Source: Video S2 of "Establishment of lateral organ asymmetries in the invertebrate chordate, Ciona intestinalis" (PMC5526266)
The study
The authors examine left/right patterning of the heart and endodermal organs in the tunicate Ciona (C. robusta / C. intestinalis type A), using inhibitors, dechorionation, fixed stainings and live imaging.

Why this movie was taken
To follow the position and membrane behaviour of heart progenitors in a living embryo, one of three filmed. No inhibitor is mentioned. The reporter Mesp>GPI:GFP (green) marks membranes of Mesp-lineage cells; in fixed embryos a Mesp reporter marked heart progenitors, atrial siphon muscle precursors and anterior tail muscle cells. Transgene uptake can be uneven between left and right. The grey background appears to be transmitted light. Single panel, ventral confocal projection, anterior to the left. The related figure covers Stages 24-27 (late tailbud to larva). The printed clock runs from 0 to 6 h over 121 frames, about 3 min apart. Scale bar 40 µm. The orange-to-white bar at lower right is not explained, and individual cells are not labelled.

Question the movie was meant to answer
How do the position, shape and membrane activity of the labelled cells behave over time?

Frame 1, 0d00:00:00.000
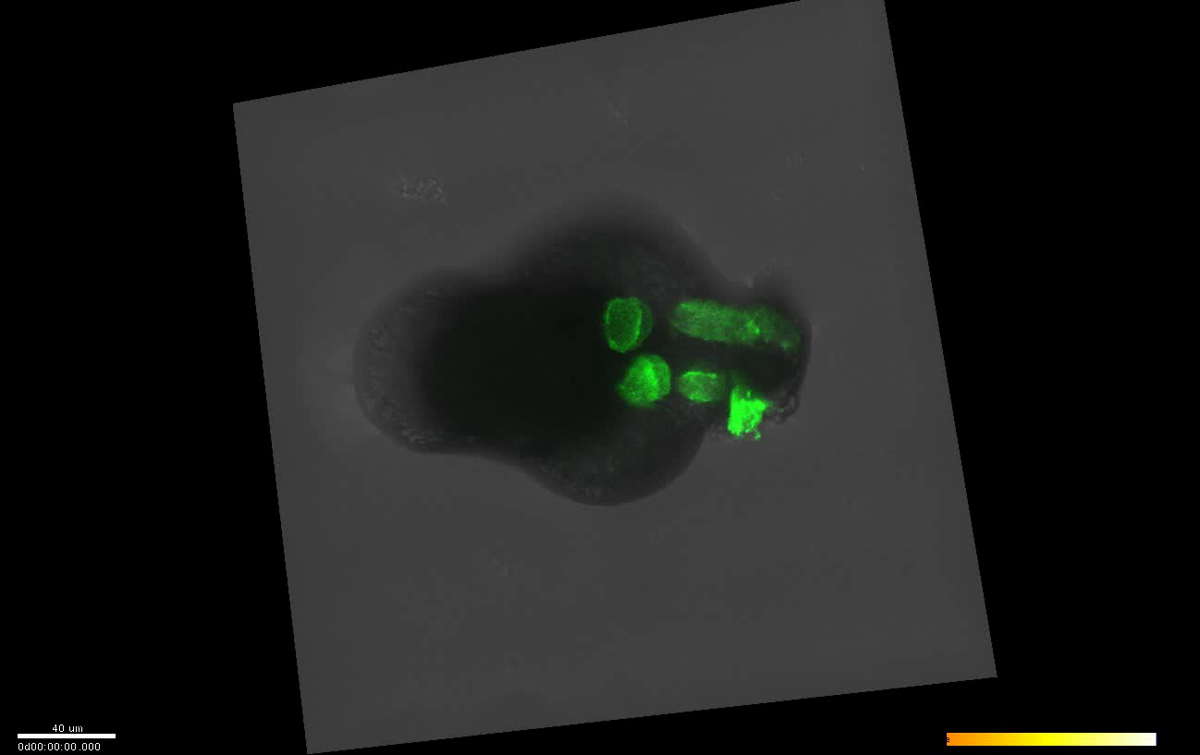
The Mesp lineage in this tunicate embryo supplies both heart and muscle. In earlier Ciona work, two founder cells on each side each divided unequally: one daughter became anterior tail muscle, while the other, a trunk ventral cell, migrated into the ventral trunk between epidermis and endoderm. Trunk ventral cells then divide to give heart progenitors near the midline and, more laterally, atrial siphon muscle precursors. Membrane-anchored GPI:GFP outlines these cells, so the movie can show whether the left and right groups meet, rearrange or extend protrusions as asymmetry emerges.

At the start, the migrating arm of the lineage has apparently already reached the trunk. Two compact, rounded groups, each about 20 µm across, flank the ventral midline and are still separate. Bright lines inside them probably mark contacts between closely apposed cells, though I cannot count the cells, and no long protrusions are evident. Behind them, elongated labelled cells in the tail base fit anterior tail muscle. The tail ends abruptly in a ragged stump, perhaps cut to stop twitching, and the very bright, irregular mass there is probably damaged labelled tissue. Differences in brightness or muscle extent between sides may reflect uneven transgene uptake or this damage, so they are not evidence of left/right patterning.

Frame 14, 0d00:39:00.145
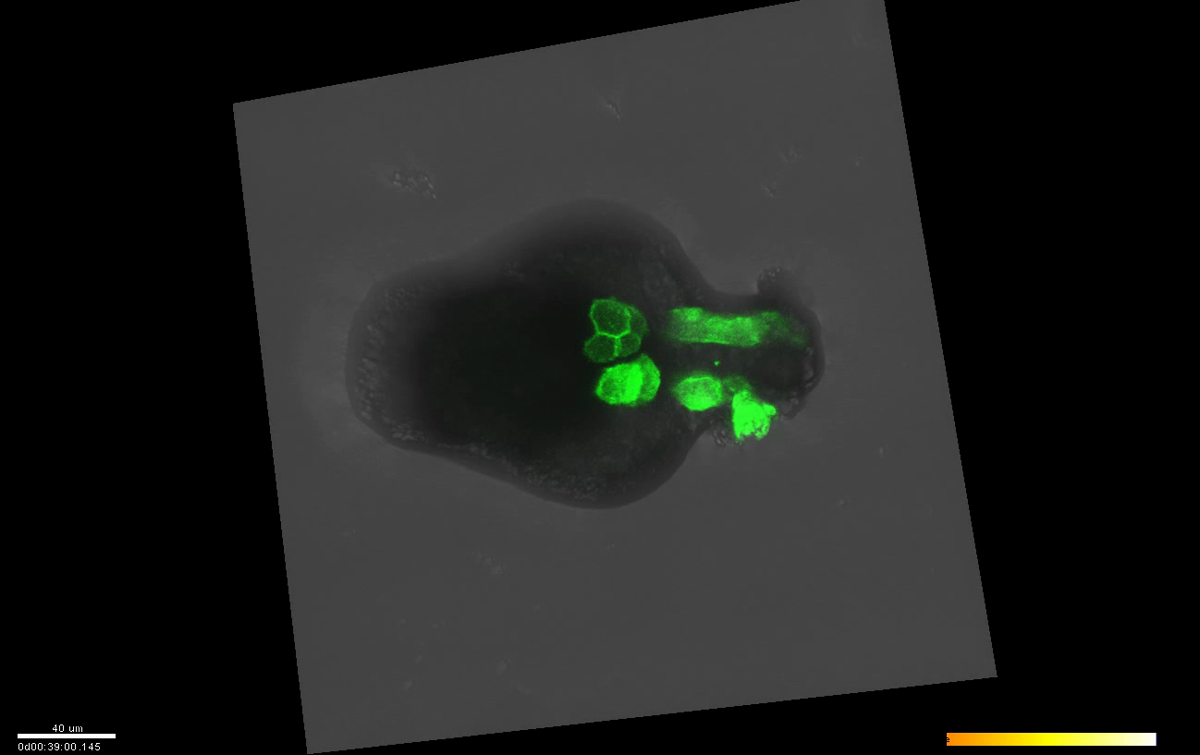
The trunk ventral cells on one side have just divided unequally, the step that in earlier Ciona work separates small median first heart precursors from larger lateral cells still able to make both heart and siphon muscle (PMC5809146). That group, probably the embryo's left in an unmirrored ventral view, keeps two apposed cells until about 18 min. The front cell, the one ahead in the trunk, divides first, at about 21 min, and its rear partner follows at about 33 min, leaving four outlines: two larger lateral cells and two smaller ones next to the midline. The small medial daughters are therefore the likely first heart precursors, though no fate marker confirms this.

The opposite pair still shows no clear new partition, so the two sides are out of step; one embryo cannot show whether that is patterned. The medial daughters now nearly touch the opposite pair, narrowing the midline gap. Both groups also lie slightly farther ahead of the tail muscle, through residual migration or trunk growth. Stronger GPI:GFP signal probably reflects reporter accumulation. The lateral front cell bears only tiny surface knobs; no long protrusions are visible.

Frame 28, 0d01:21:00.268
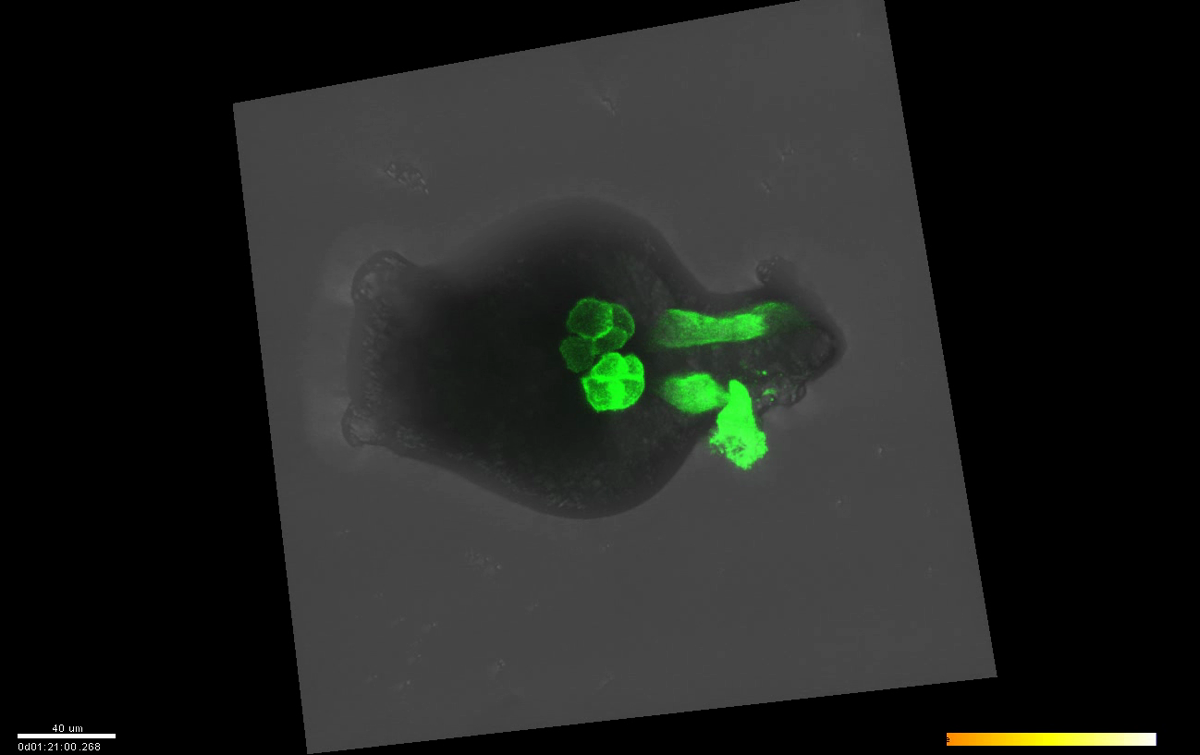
The second heart lineage group has now caught up, so the asynchrony was a delay rather than a failure to divide. The trunk ventral cells on the probable right side round into a compact pair, broaden across the body by 60 min and show four outlines by 63 min, both cells dividing almost together. They trail the left's front cell by about 42 min and its rear cell by about 30 min. The medial pair looks slightly smaller at first but less clearly so by 81 min, so the inequality is weaker evidence here than on the left.

These medial daughters now abut the left group in projection, bringing the likely first heart precursors together at the midline. The left cells have also spread obliquely, their front medial cell moving farthest forward, perhaps by active rearrangement or simply because the right cells displace it. Any protrusions are short.

Meanwhile, two adhesive papillae bulge from the front of the head, showing that development continues despite the tail damage. The bright mass at the stump is extruding outward, probably as dying tissue.

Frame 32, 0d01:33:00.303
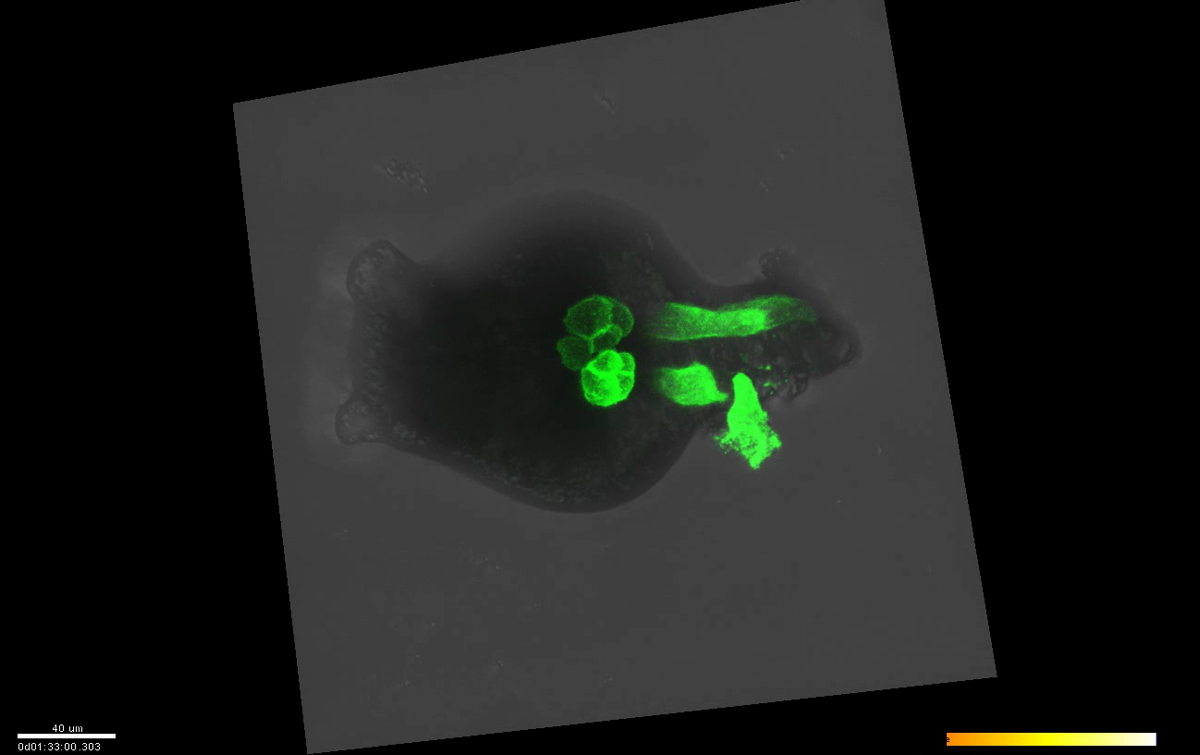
The heart lineage now pauses between divisions and packs more tightly at the midline. The right group keeps four cells but shortens along the head-tail axis into a compact ball, its rear edge drawing forward while its front edge hardly moves. Its two medial cells now look like small caps on larger lateral cells, so the unequal division I had doubted here is better supported, though a change in tilt could exaggerate the difference in projection. Rounded mitotic daughters probably settle as their contacts widen, but adhesion itself is not visible.

The left group barely rearranges: its front medial cell stays ahead of the others, and the two sides remain abutting without obvious mixing or long protrusions. Contact therefore does not immediately trigger reshuffling.

Elsewhere, the papillae push slightly forward and the tail stump backward as the body lengthens. The damaged mass pulls away from the right tail muscle, consistent with dying tissue being shed.

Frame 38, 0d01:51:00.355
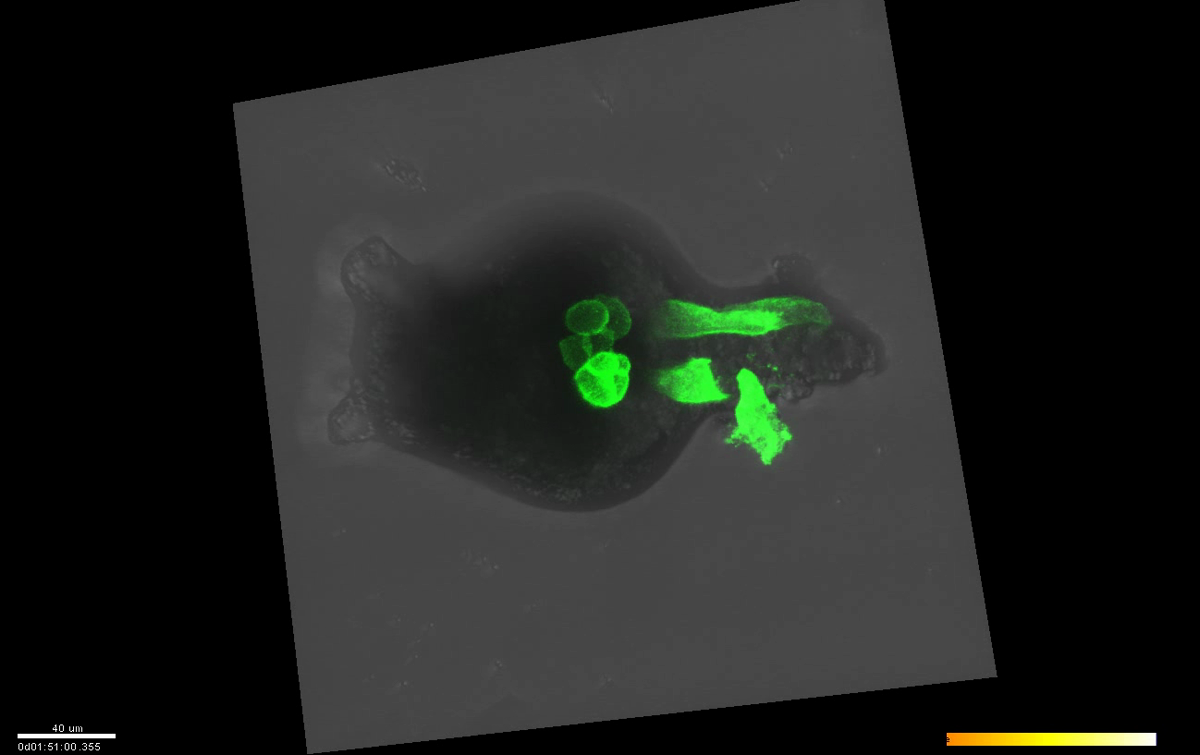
The heart lineage remains between divisions, its cells changing shape rather than number. In the left group, the front lateral cell gradually becomes a smaller, smooth oval that overlaps its rear lateral sister, while the front medial cell turns angular. The oval cell may be rounding for mitosis: in earlier Ciona work, these larger cells divide again into second heart precursors and siphon muscle precursors. No new partition appears, however, so tilting or sliding over its sister could explain the same outline.

The right group becomes smoother and more polygonal, with one small rear medial cell still distinct, consistent with broader cell contacts and tighter packing. The groups stay abutted, with neither mixing nor long protrusions evident.

The tail stump extends about 10 µm backward, far more than the heart groups shift. The left muscle lengthens with it and narrows at its middle, whereas the shorter right muscle mainly reshapes its rear end. This difference probably reflects the injury, which may have uncoupled the right muscle from the extending tail.

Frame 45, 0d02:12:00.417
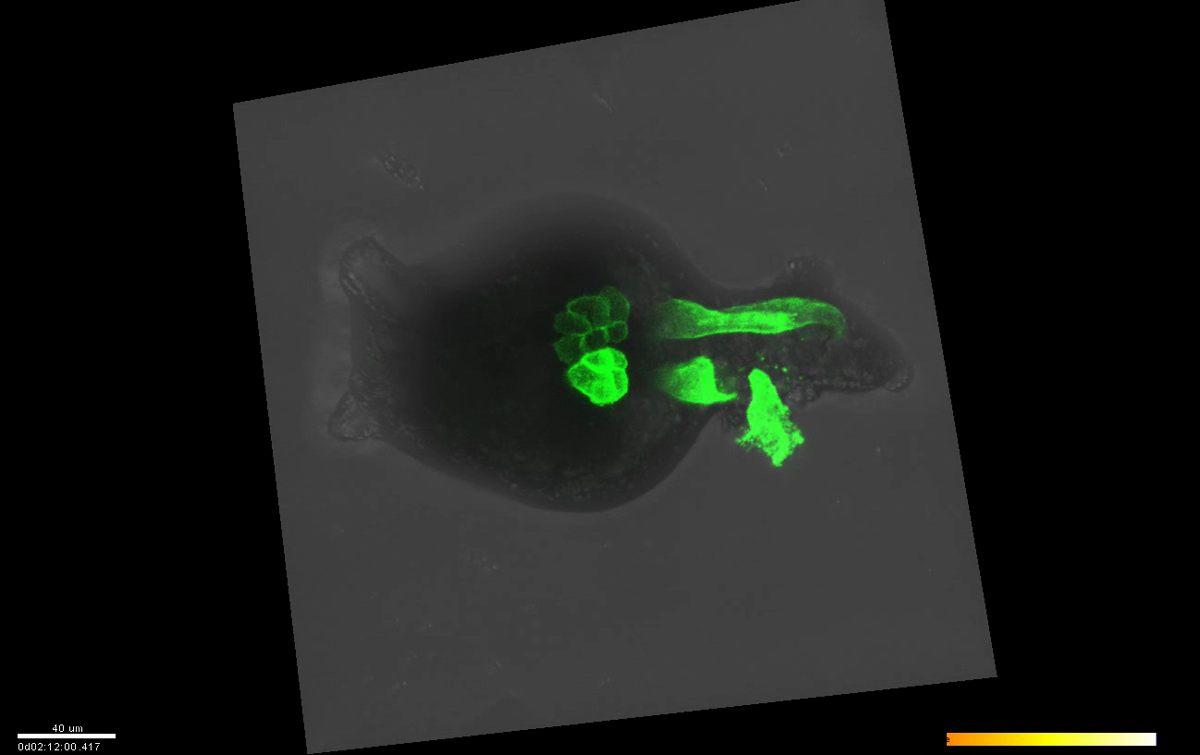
The left trunk ventral lineage is dividing again, and the new daughters probably separate second heart precursors from atrial siphon muscle precursors. The smooth oval lateral cell was indeed rounding for mitosis: at about 117 min it pinches off a smaller cell at its front, medial side. Its rear lateral sister stays whole until about 123 min and buds a small medial cell by 126 min, leaving a cluster of six. Larger outlines lie laterally, with small cells between them and the earlier medial daughters. This fits the unequal division that in earlier Ciona work yields small median second heart precursors and large lateral siphon muscle founders (PMC5809146), though no fate marker is present.

The right group reshapes slightly without a clear new division, so the left remains ahead. About 95 min separate the left group's two rounds, for the front and the rear cell alike, suggesting that each side follows its own similar cycle, with the right offset by its earlier delay. The groups stay abutted, without obvious mixing or long protrusions.

The tail stump lengthens another 10 µm or so and tapers, while the left muscle's rear end advances less.

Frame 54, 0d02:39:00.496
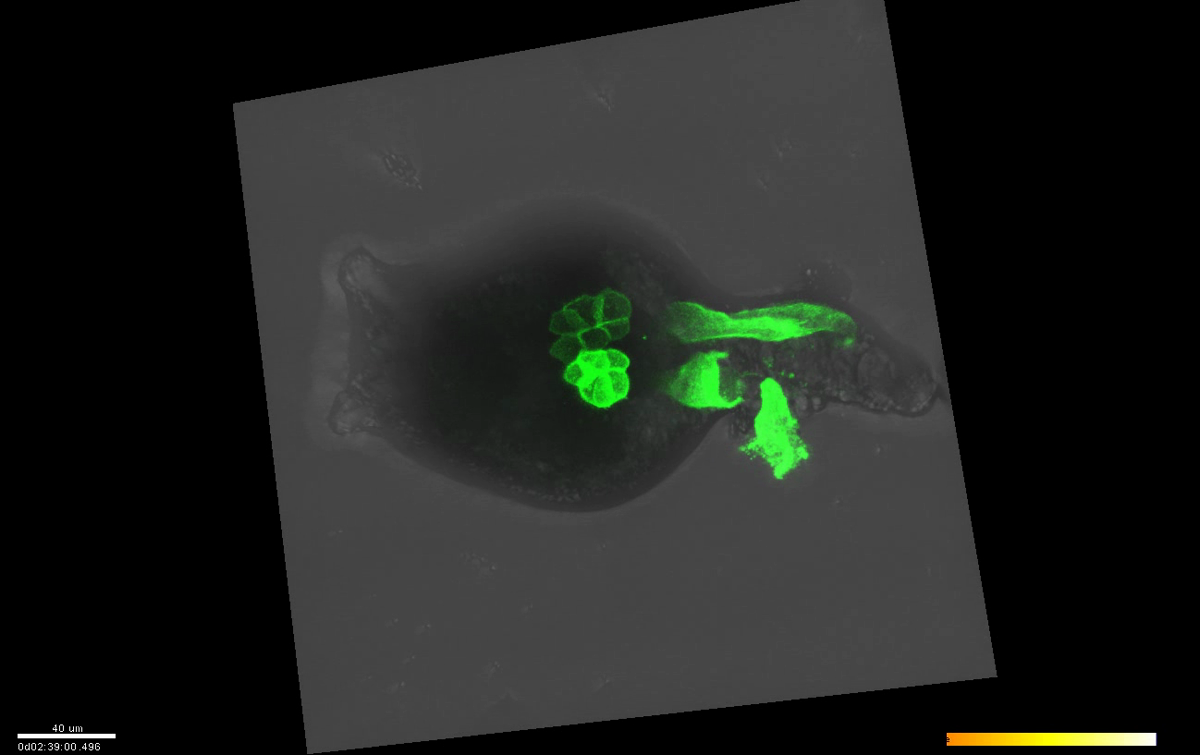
The right trunk ventral lineage has now entered the division the left made first. Its front lateral cell rounds into a smooth oval by about 150 min, lengthens at 153 min and by 156 min has pinched off a small rounded cell at its front. The group forms a knobbly cluster of about five cells, because the rear lateral cell has not yet divided. By position, the new small cell is probably a second heart precursor and its large lateral sister a siphon muscle precursor, though no fate marker is present.

The right repeats the left's sequence with the front cell leading, and the front cells are still about 39 min apart, close to the first round's delay. Both sides therefore seem to run at the same pace from different starting times.

A short spike, about 3 µm long, stands on the right group's lateral edge where its two lateral cells meet, from about 135 min until the division, then disappears. It is the clearest protrusion so far, but it does not accompany any rearrangement of the group. The groups stay abutted without obvious mixing.

Left cells keep their arrangement while their contacts straighten, consistent with post-mitotic settling. The tail stump lengthens by more than 10 µm, again outpacing the left muscle, while the right muscle's rear edge becomes concave.

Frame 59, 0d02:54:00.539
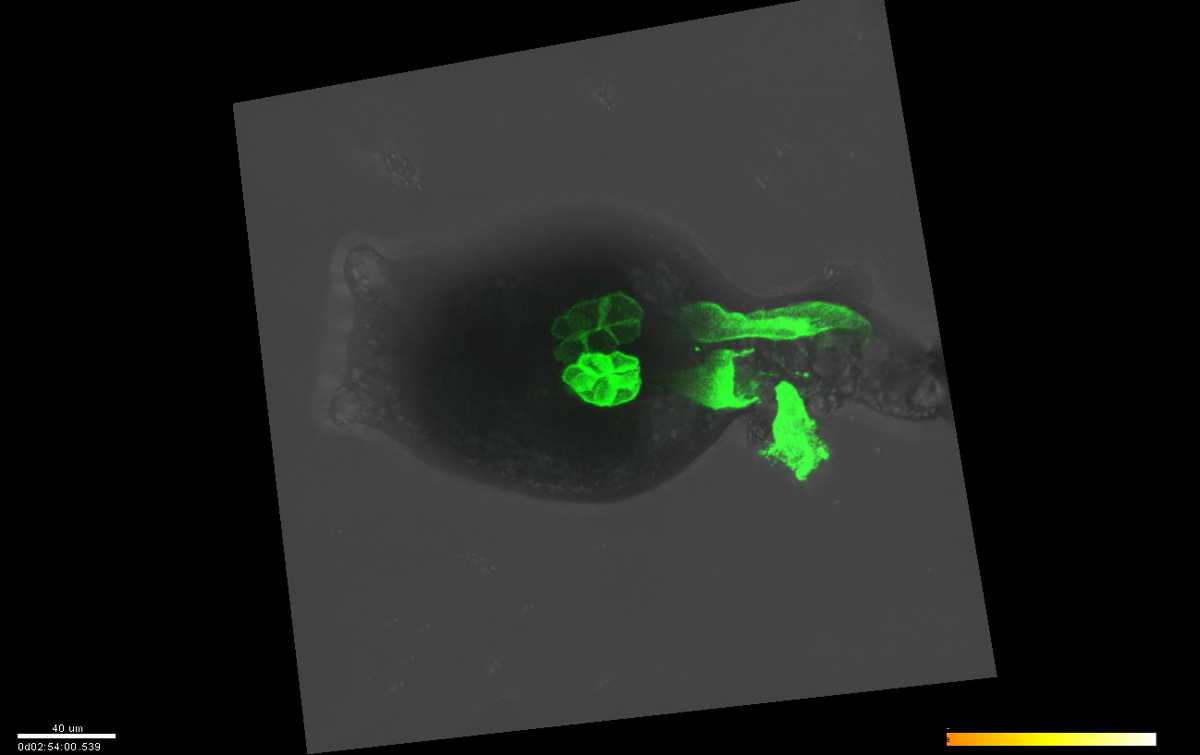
The right trunk ventral lineage completes its second division: the rear lateral cell rounds by about 165 min and by 168 min a small cell is wedged between it and the rear medial cell, giving six cells. This is probably the second of two second heart precursors on this side. It trails the matching left division by about 42 min, so the delay between sides has persisted nearly unchanged. The group then turns from a knobbly rosette into a smooth, compact oval, its boundaries converging toward the middle, probably as contacts broaden after mitosis, and the lateral spike is gone.

The left group mostly keeps its cell arrangement. Both groups lengthen backward by several micrometres while their front edges barely move, and they stay abutted without clear mixing or long protrusions.

Meanwhile, the trunk narrows slightly and the tail base shifts about 6 µm backward, with the left muscle moving largely as a unit rather than lengthening. Trunk elongation therefore probably carries the muscle and also stretches the heart groups, so their new shape need not reflect active migration.

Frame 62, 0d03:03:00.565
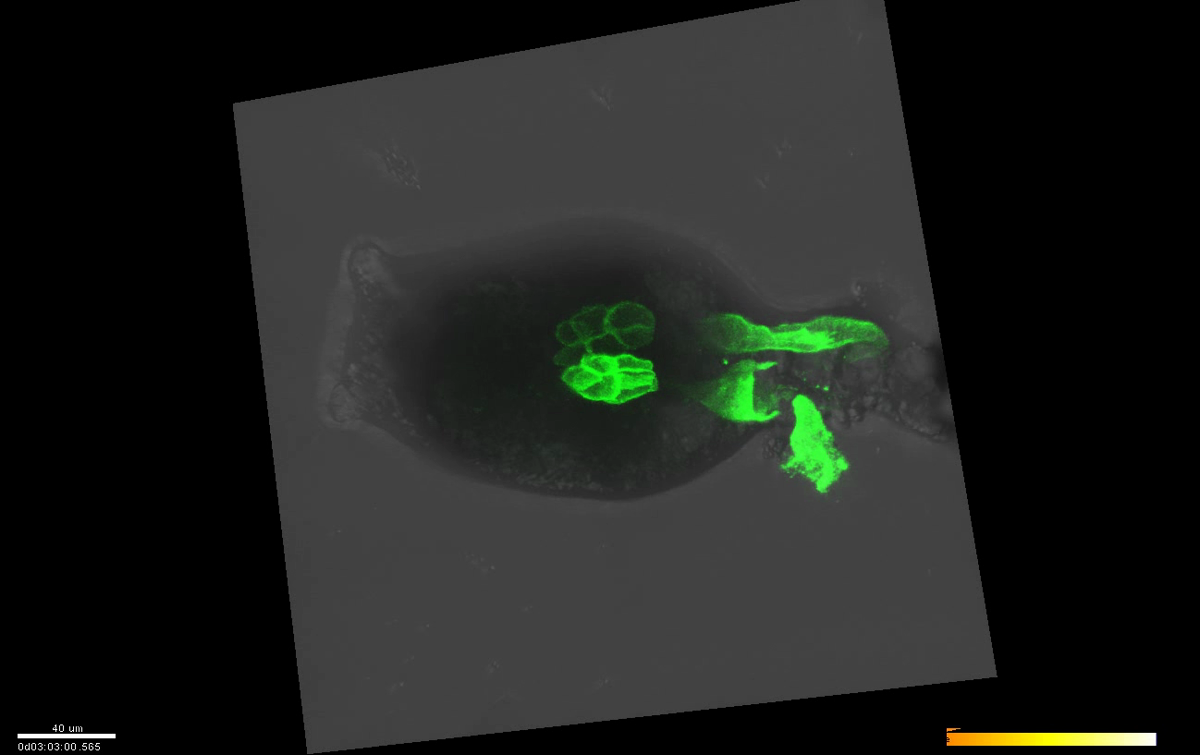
The right heart group is now being drawn out along the head-tail axis, its rear cells lengthening into parallel fingers while its front stays almost fixed. The group grows from about 31 to 38 µm and narrows slightly, its rear edge becoming notched. Individual cells visibly stretch, so no new division is needed to explain the shape.

The trunk narrows and the tail base moves about 7 µm backward, nearly matching the rear edge of the right group, which still favours pulling by elongating tissue. The left group's rear edge moves only about 5 µm, however, and its rear lateral cell rounds up instead of stretching. Passive extension alone therefore may not suffice: the right cells could be crawling rearward, or the two sides could differ in adhesion or stiffness. The rounded left cell may be preparing for mitosis, but no new partition appears.

The groups still touch near their fronts, without obvious mixing. The blunt rear fingers could be early protrusions, but no thin extensions are resolved.

